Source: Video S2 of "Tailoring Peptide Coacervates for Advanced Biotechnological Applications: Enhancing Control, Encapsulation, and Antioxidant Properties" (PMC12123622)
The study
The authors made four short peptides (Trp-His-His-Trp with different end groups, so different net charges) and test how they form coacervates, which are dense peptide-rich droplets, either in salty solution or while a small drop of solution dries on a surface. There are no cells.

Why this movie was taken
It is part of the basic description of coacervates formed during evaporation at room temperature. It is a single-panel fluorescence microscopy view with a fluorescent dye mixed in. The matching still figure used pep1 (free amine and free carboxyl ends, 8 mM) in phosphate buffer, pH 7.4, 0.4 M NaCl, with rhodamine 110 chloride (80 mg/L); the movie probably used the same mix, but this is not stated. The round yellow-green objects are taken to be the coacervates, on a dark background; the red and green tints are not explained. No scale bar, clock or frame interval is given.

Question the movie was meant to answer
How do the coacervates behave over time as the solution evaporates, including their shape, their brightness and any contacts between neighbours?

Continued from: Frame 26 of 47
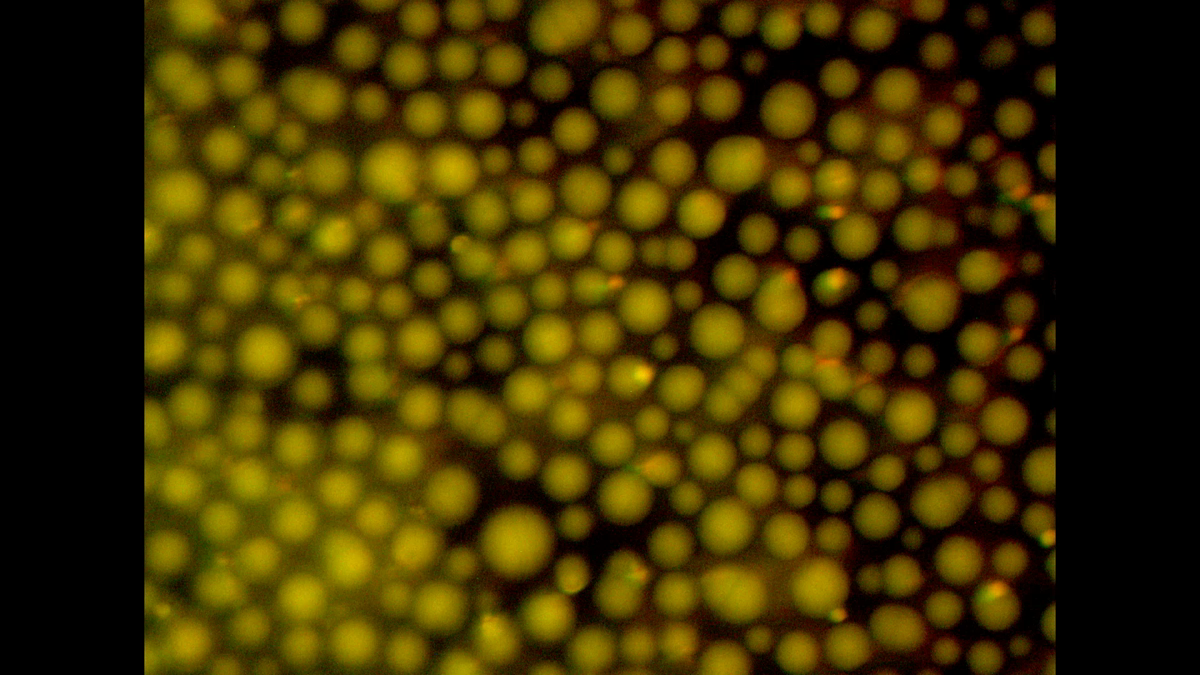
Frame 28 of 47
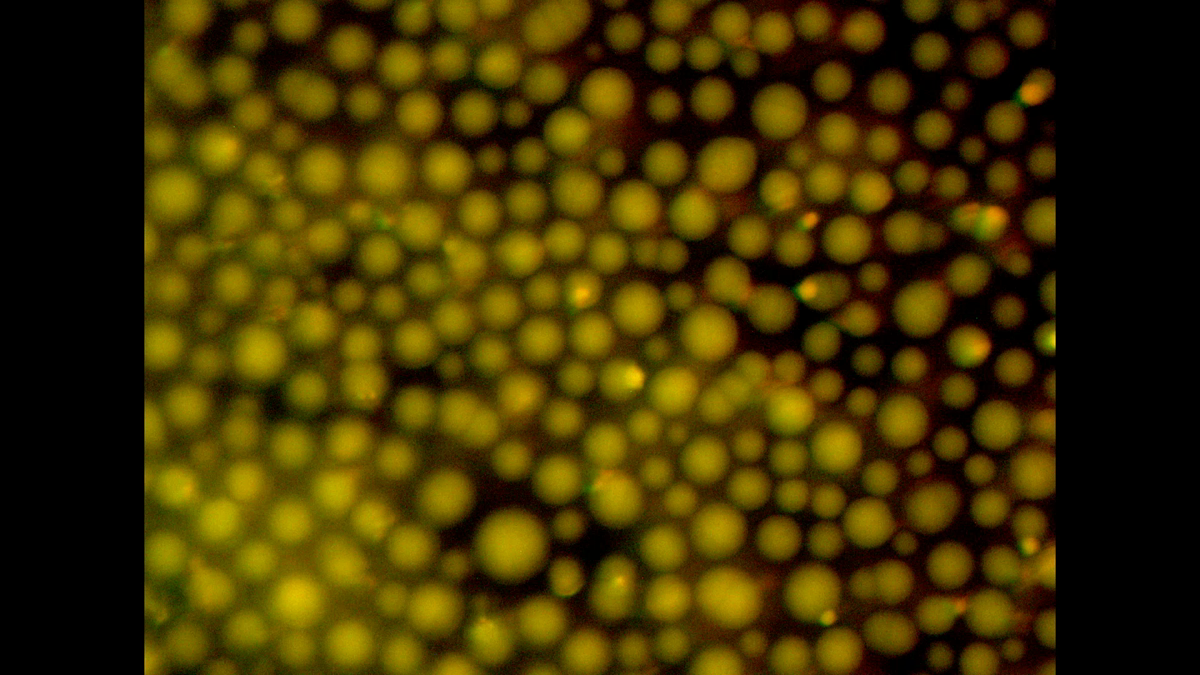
Flow in the drying liquid is still reshaping coacervates only briefly, while fusion proceeds slowly. The large coacervate that had become a teardrop is round again by the last frame, once its speck moves toward the hazier side and reaches the next droplet. That favours passing contact or optical overlap over merging. Another droplet on the clearer side shows the same sequence: a speck reaches its far edge, draws out a point, then appears as a bright patch within a rounded outline. Whether the speck enters the peptide phase or crosses above or below it remains unresolved.

The two clearer-side ovals keep smooth, waist-free outlines, strengthening the case that both pairs fused. The edge capsule shows faint seams beneath an otherwise smooth oval outline, so dilute-phase films may persist. Elsewhere, a small dim droplet that has drifted against a larger neighbour stays distinct from it, another contact without fusion so far. Unmerged droplets show no clear growth.

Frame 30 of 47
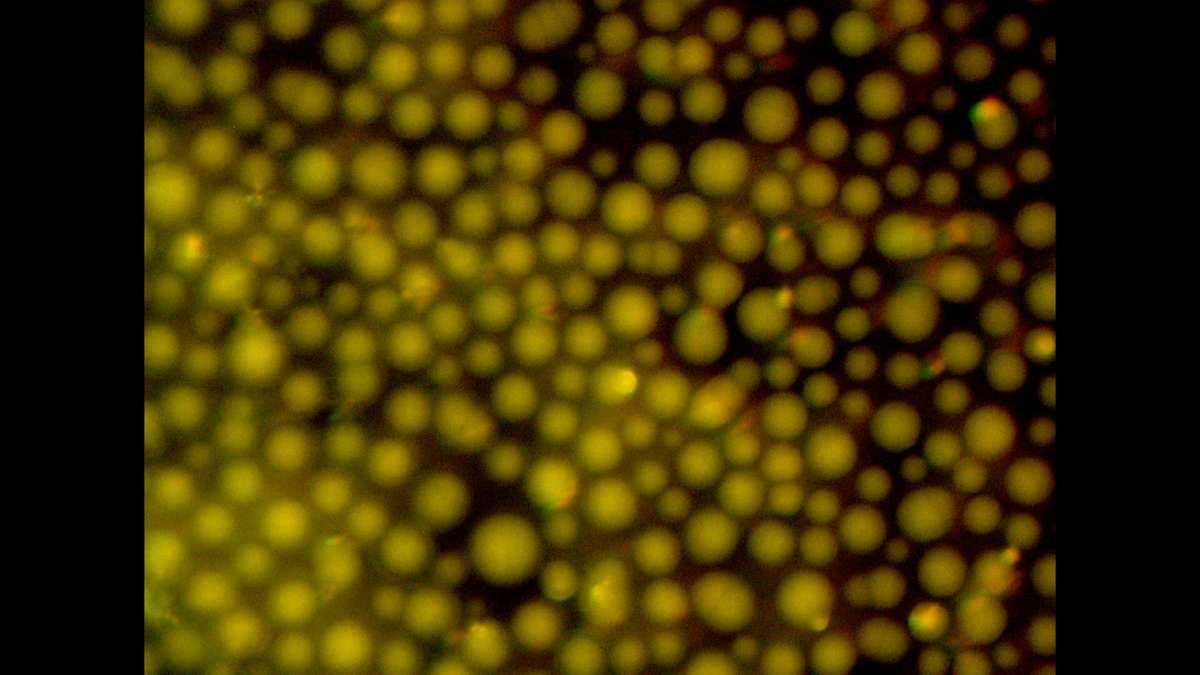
Drying-driven flow keeps carrying bright material past the coacervates, and their brightening reverses once it leaves. On the clearer side, a bright patch crosses one coacervate from its far edge and emerges as a separate speck on the hazier side within two frames, leaving the droplet round and dimmer. Another speck leaves an oval coacervate and reaches the edge of a larger neighbour; the oval shows no lasting brightening. Together these favour passing particles or small aggregates over dye accumulating in the dense phase.

The small dim coacervate I described as distinct now forms a smooth, elongated outline with its larger neighbour. Its dilute-phase film may have ruptured, letting interfacial tension pull the peptide phases together, but a speck has just reached the pair, so added light could hide the gap. The large upper coacervate that took in a bead rounds further but is still slightly oval, whereas the edge capsule and a lower oval keep faint seams. Another bead stays at its host's edge as both drift, having come in faster as a speck, and unmerged droplets show no clear growth.

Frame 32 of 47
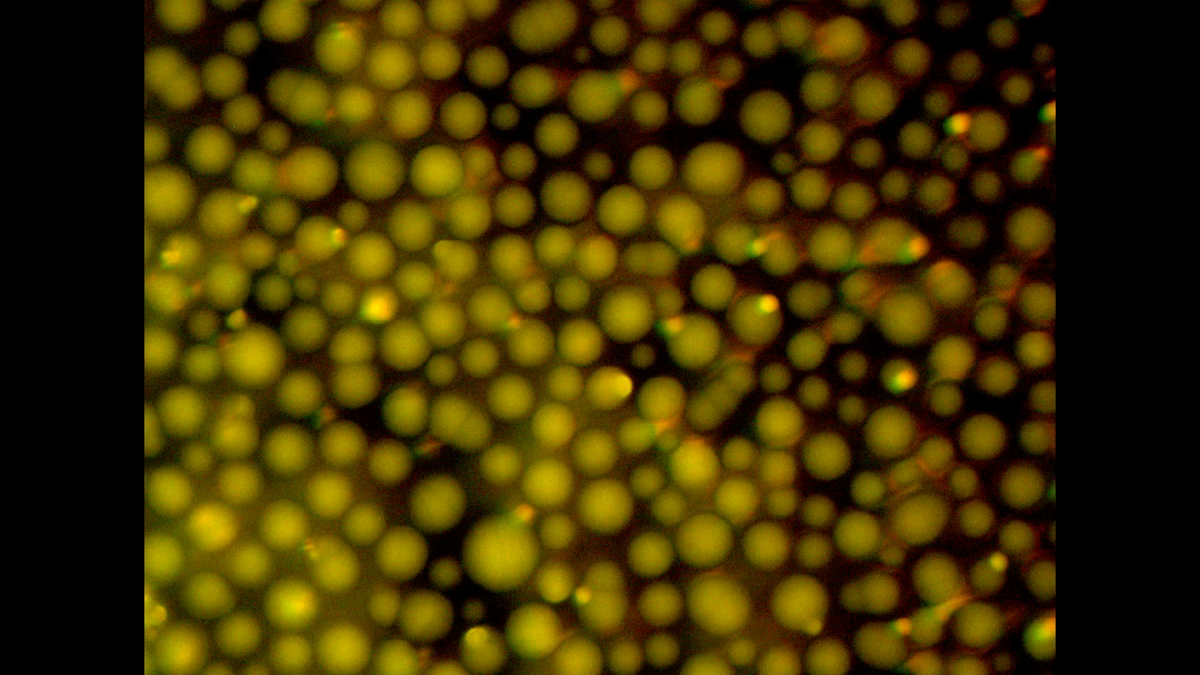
Drying-driven flow is still moving bright material past the coacervates, and here its light hid their true arrangement. Toward the clearer side, a bright oval dims as that material moves on to a lower neighbour, exposing a row of about three small, dim droplets that touch but keep faint seams. They were separate earlier and came together as they drifted; films of dilute phase, or adhesive contact, probably still separate them. The large and small coacervates that had taken a common outline still have a bright speck on them, so whether they have fused cannot be read yet.

Elsewhere, a speck moves from the rim of a large coacervate to inside its outline, while the droplet stays round and otherwise unchanged; another lights most of a small droplet. Neither shows whether the speck enters the peptide phase or passes over or under it. The lower doublet looks slightly rounder, fitting slow relaxation by interfacial tension, whereas a small waisted pair near the centre keeps its seam and the bead on its host's lower edge is not absorbed. Unmerged droplets show no clear growth.

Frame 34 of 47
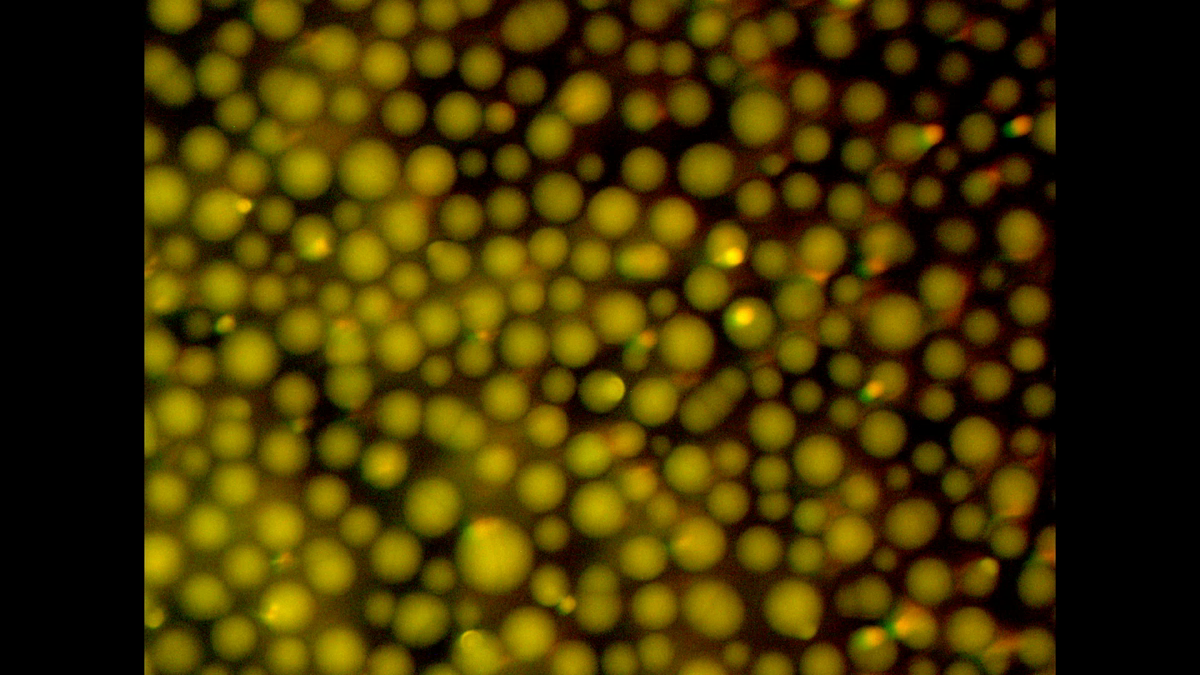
Two kinds of bright material are now easier to separate. Drying-driven flow takes two specks from the rims of neighbouring coacervates to positions within their outlines, at nearly the same speed as another speck that leaves its droplet on the clearer side. All outpace the coacervates' slow drift, and the hosts stay round. Material embedded in viscous peptide should slow to its host's pace, so these specks probably pass over or under the droplets, although optical shifts limit that test. The beads at the rims of other coacervates, by contrast, travel with their hosts, so they are probably held at the interface.

Contacts make little secure progress. The three-droplet row toward the clearer side briefly looks like a smoother oval, then shows its seams again, so it has not fully fused. The small waisted pair near the centre looks like a capsule, but a speck is lighting it, so its gap may be hidden. The lower doublet keeps its seam, and unmerged droplets show no clear growth.

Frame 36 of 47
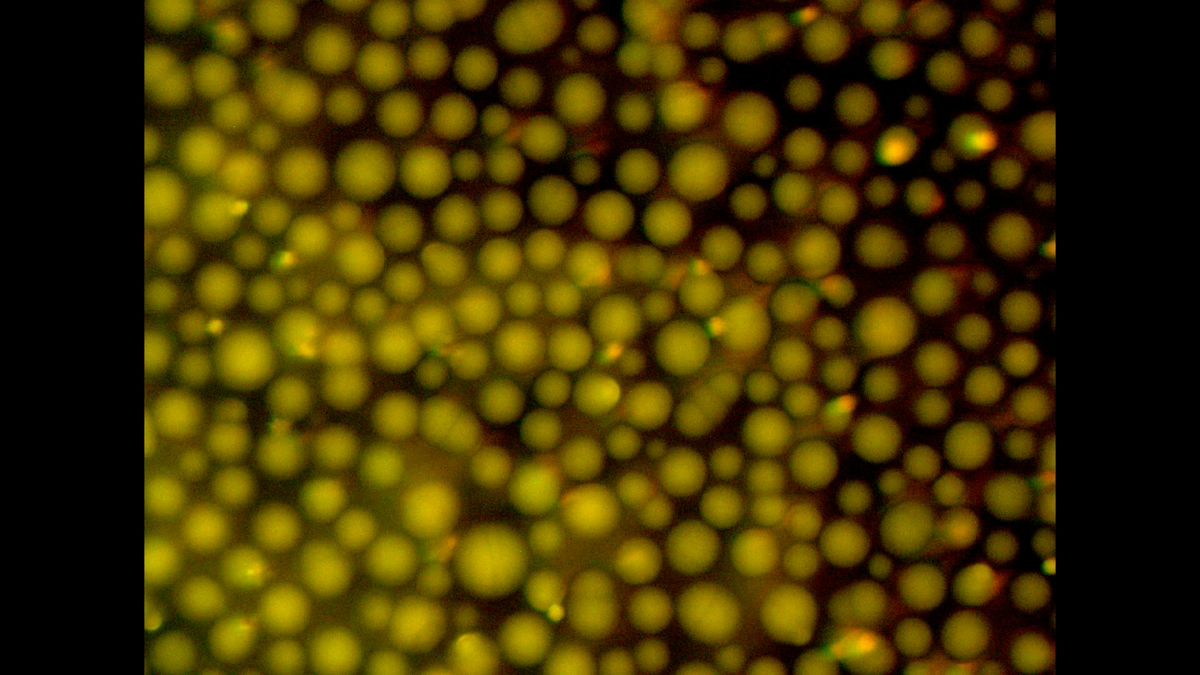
A coalescence hidden by passing light is now exposed. On the clearer side, the large and small coacervates that met several frames ago form one smooth oval with neither waist nor seam once their speck departs, so their film has ruptured and interfacial tension is rounding the joined body. Drying-driven flow carries bright material clear of other coacervates without such a change. In a central droplet, a bright patch moves from inside the outline to the rim and then separates as a distinct speck on the hazier side, while its host stays round. The patch kept its speed while inside the outline, which favours passage over or under the droplet. A nearby speck leaves its droplet for the next one, and the largest coacervate also loses its rim patch.

The small waisted pair near the centre again shows two dim lobes once its speck has gone, although its outline has almost lost its waist, so it is in close contact but not clearly joined. The three-droplet row keeps its seams and the lower doublet is nearly circular. One rim bead dims slightly as it drifts with its host, and unmerged droplets show no clear growth.

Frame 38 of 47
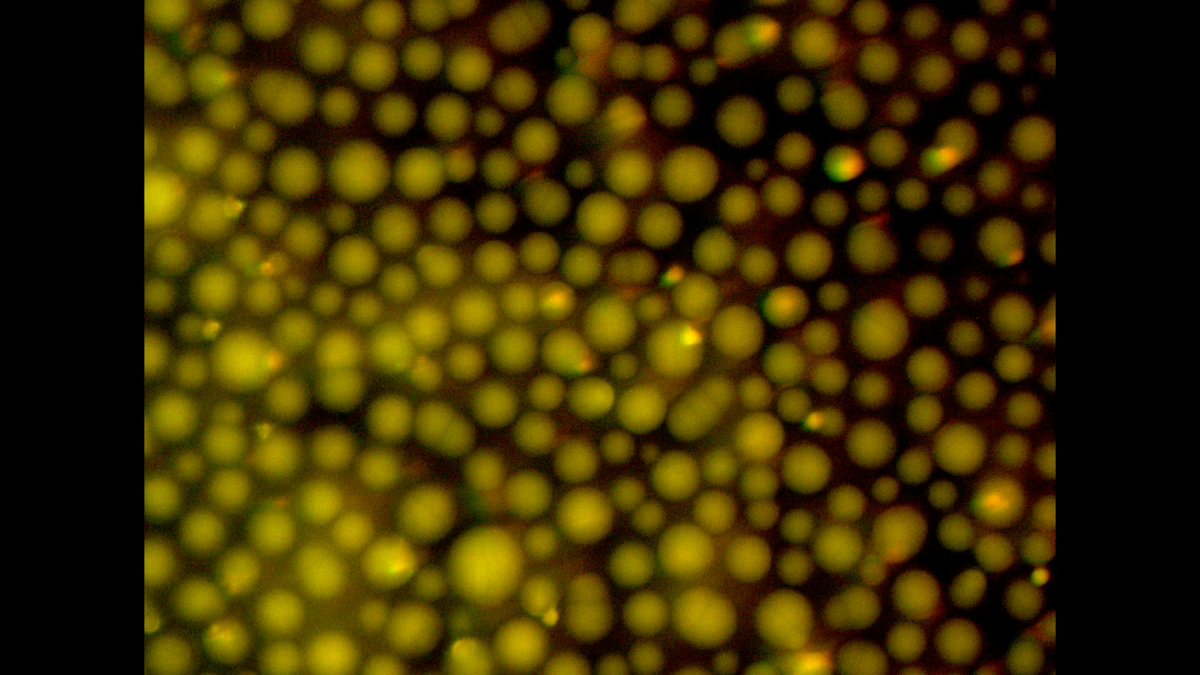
Drying-driven flow hands bright material from one coacervate to the next, and the hosts keep their shape. On the clearer side, a brightly lit droplet dims while its neighbour toward the hazier side lights up, with a speck seen in the gap between them midway. A second speck leaves a small droplet, reaches the rim of a larger one and then lies inside its outline; a third does the same nearby. The small donor stays round and dim. Passage over or under the droplets still fits best, though entry into the peptide phase is not excluded.

Fusion remains incomplete at several contacts. A large upper oval that looked smooth now shows a faint seam, so dilute-phase film or adhesive contact may persist there, and a smooth outline alone does not establish merging. The three-droplet row, the small central pair and the small and larger droplets beside the lower doublet also keep their seams, whereas the lower doublet itself is nearly circular. One large lower coacervate takes in its rim bead: the bead loses over half its remaining contrast and only a soft corner is left, much as an earlier bead was absorbed. Unmerged droplets show no clear growth.

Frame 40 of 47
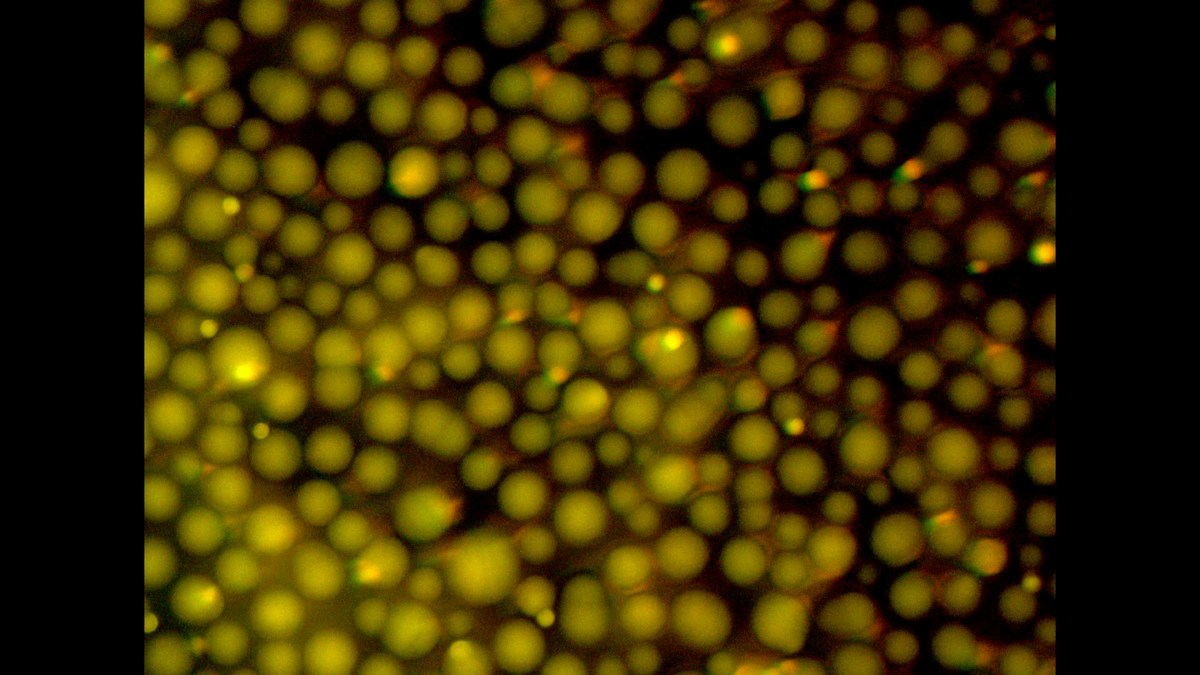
Drying-driven flow keeps passing bright material between coacervates. Near the centre, a patch leaves one droplet, which dims, crosses the gap, and lies at the rim of its larger neighbour by the last frame; another lights a large upper droplet. The new pointed outlines on clearer-side droplets sit where specks meet their rims, so they need not be mergers. One speck behaves differently: having crossed other droplets at a steady pace, it reaches a large central droplet and begins to slow inside its outline, so this host may be catching it.

The small waisted central pair becomes a tapered oval although its speck now lies beside it rather than on it, which supports fusion. The seamed oval at the upper edge also becomes compact, as interfacial tension would produce, but it is close to leaving view. The three-droplet row looks smoother, a change that has reversed before. The lower doublet is nearly circular with no clear seam, while the small and larger droplets beside it still show a seam. A sudden sharpening of focus accompanies these changes, so small differences in seams may be optical. Unmerged droplets show no clear growth.

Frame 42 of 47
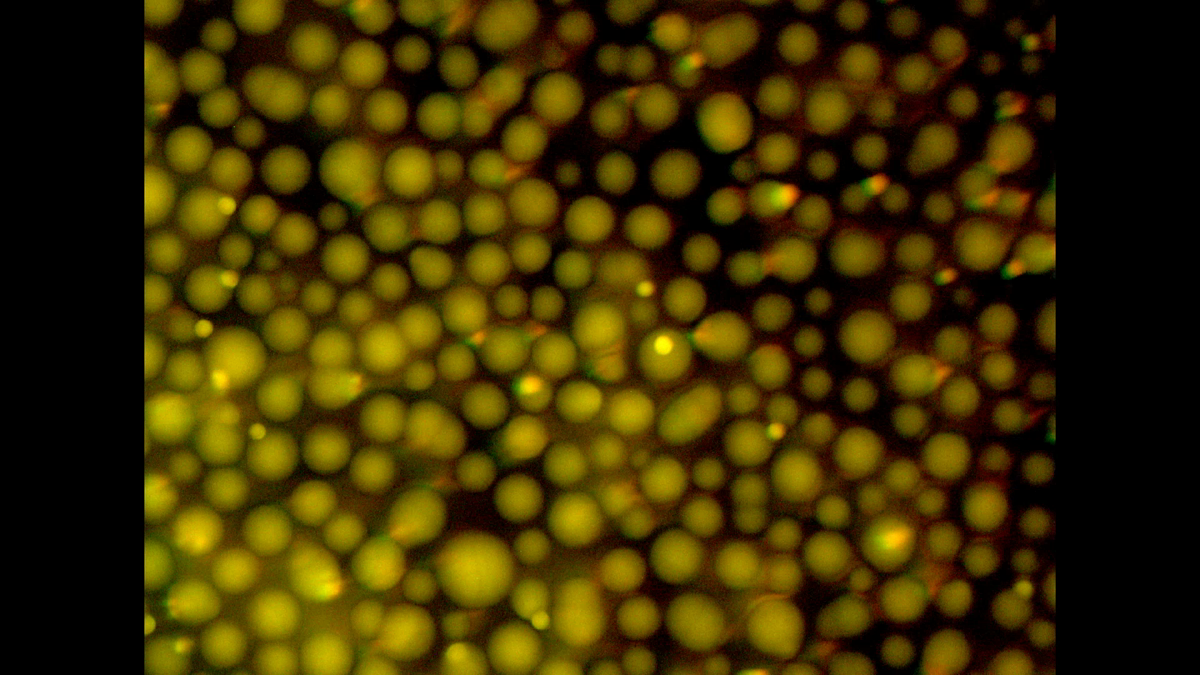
A coacervate near the centre catches a passing speck. The bright body that had been slowing inside this large droplet comes down to about its host's pace and becomes a compact bead with a fixed place inside the outline, while diffuse bright material beside it moves away. It had been travelling three to four times faster, so the specks and the held beads are probably the same kind of body, and this one is now embedded in the peptide or stuck to the droplet's surface. Other specks still pass. In the next coacervate toward the clearer side, a patch crosses from the far rim to the near rim in two frames, leaving a point there; a lower droplet shows the same sequence. These fast crossings again favour passage over or under.

The small central pair stays merged in outline and becomes more compact, supporting fusion and slow rounding by interfacial tension. The large upper oval loses its seam, so its dilute-phase film may have ruptured, though it has looked smooth before and a bright streak passes beside it. Unmerged droplets show no clear growth.

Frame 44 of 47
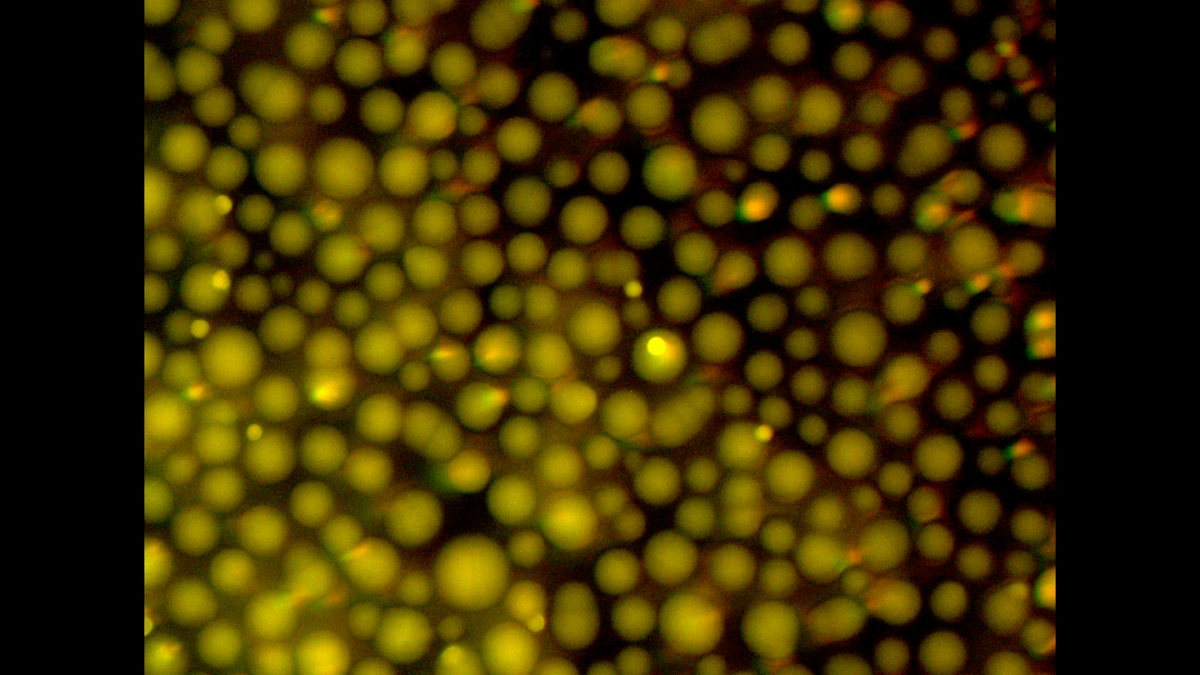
Drying-driven flow again carries bright material across coacervates without leaving lasting dye behind. In a large droplet low on the clearer side, a bright patch moves to the rim and then into the gap beside the next droplet, leaving its host round and dim. Nearby, a droplet pointed toward the incoming side brightens, then becomes a teardrop pointing toward the hazier side. That reversal follows the passing material, so it supports passage over or under the droplet, or brief contact, rather than fusion. Near the centre, the compact bead keeps its place as new diffuse light reaches its host, strengthening the idea that it is embedded or held at the surface.

Slow mergers continue beneath this traffic. The large lower coacervate that took in a rim bead has almost lost the corner it left. The lower doublet looks circular, although passing light covers it by the last frame. The small and larger droplets beside it, and an upper oval on the hazier side, still show two lobes. The small central pair keeps its waist-free outline but shows a hint of a seam, so its contents may not be fully joined. Unmerged droplets show no clear growth.

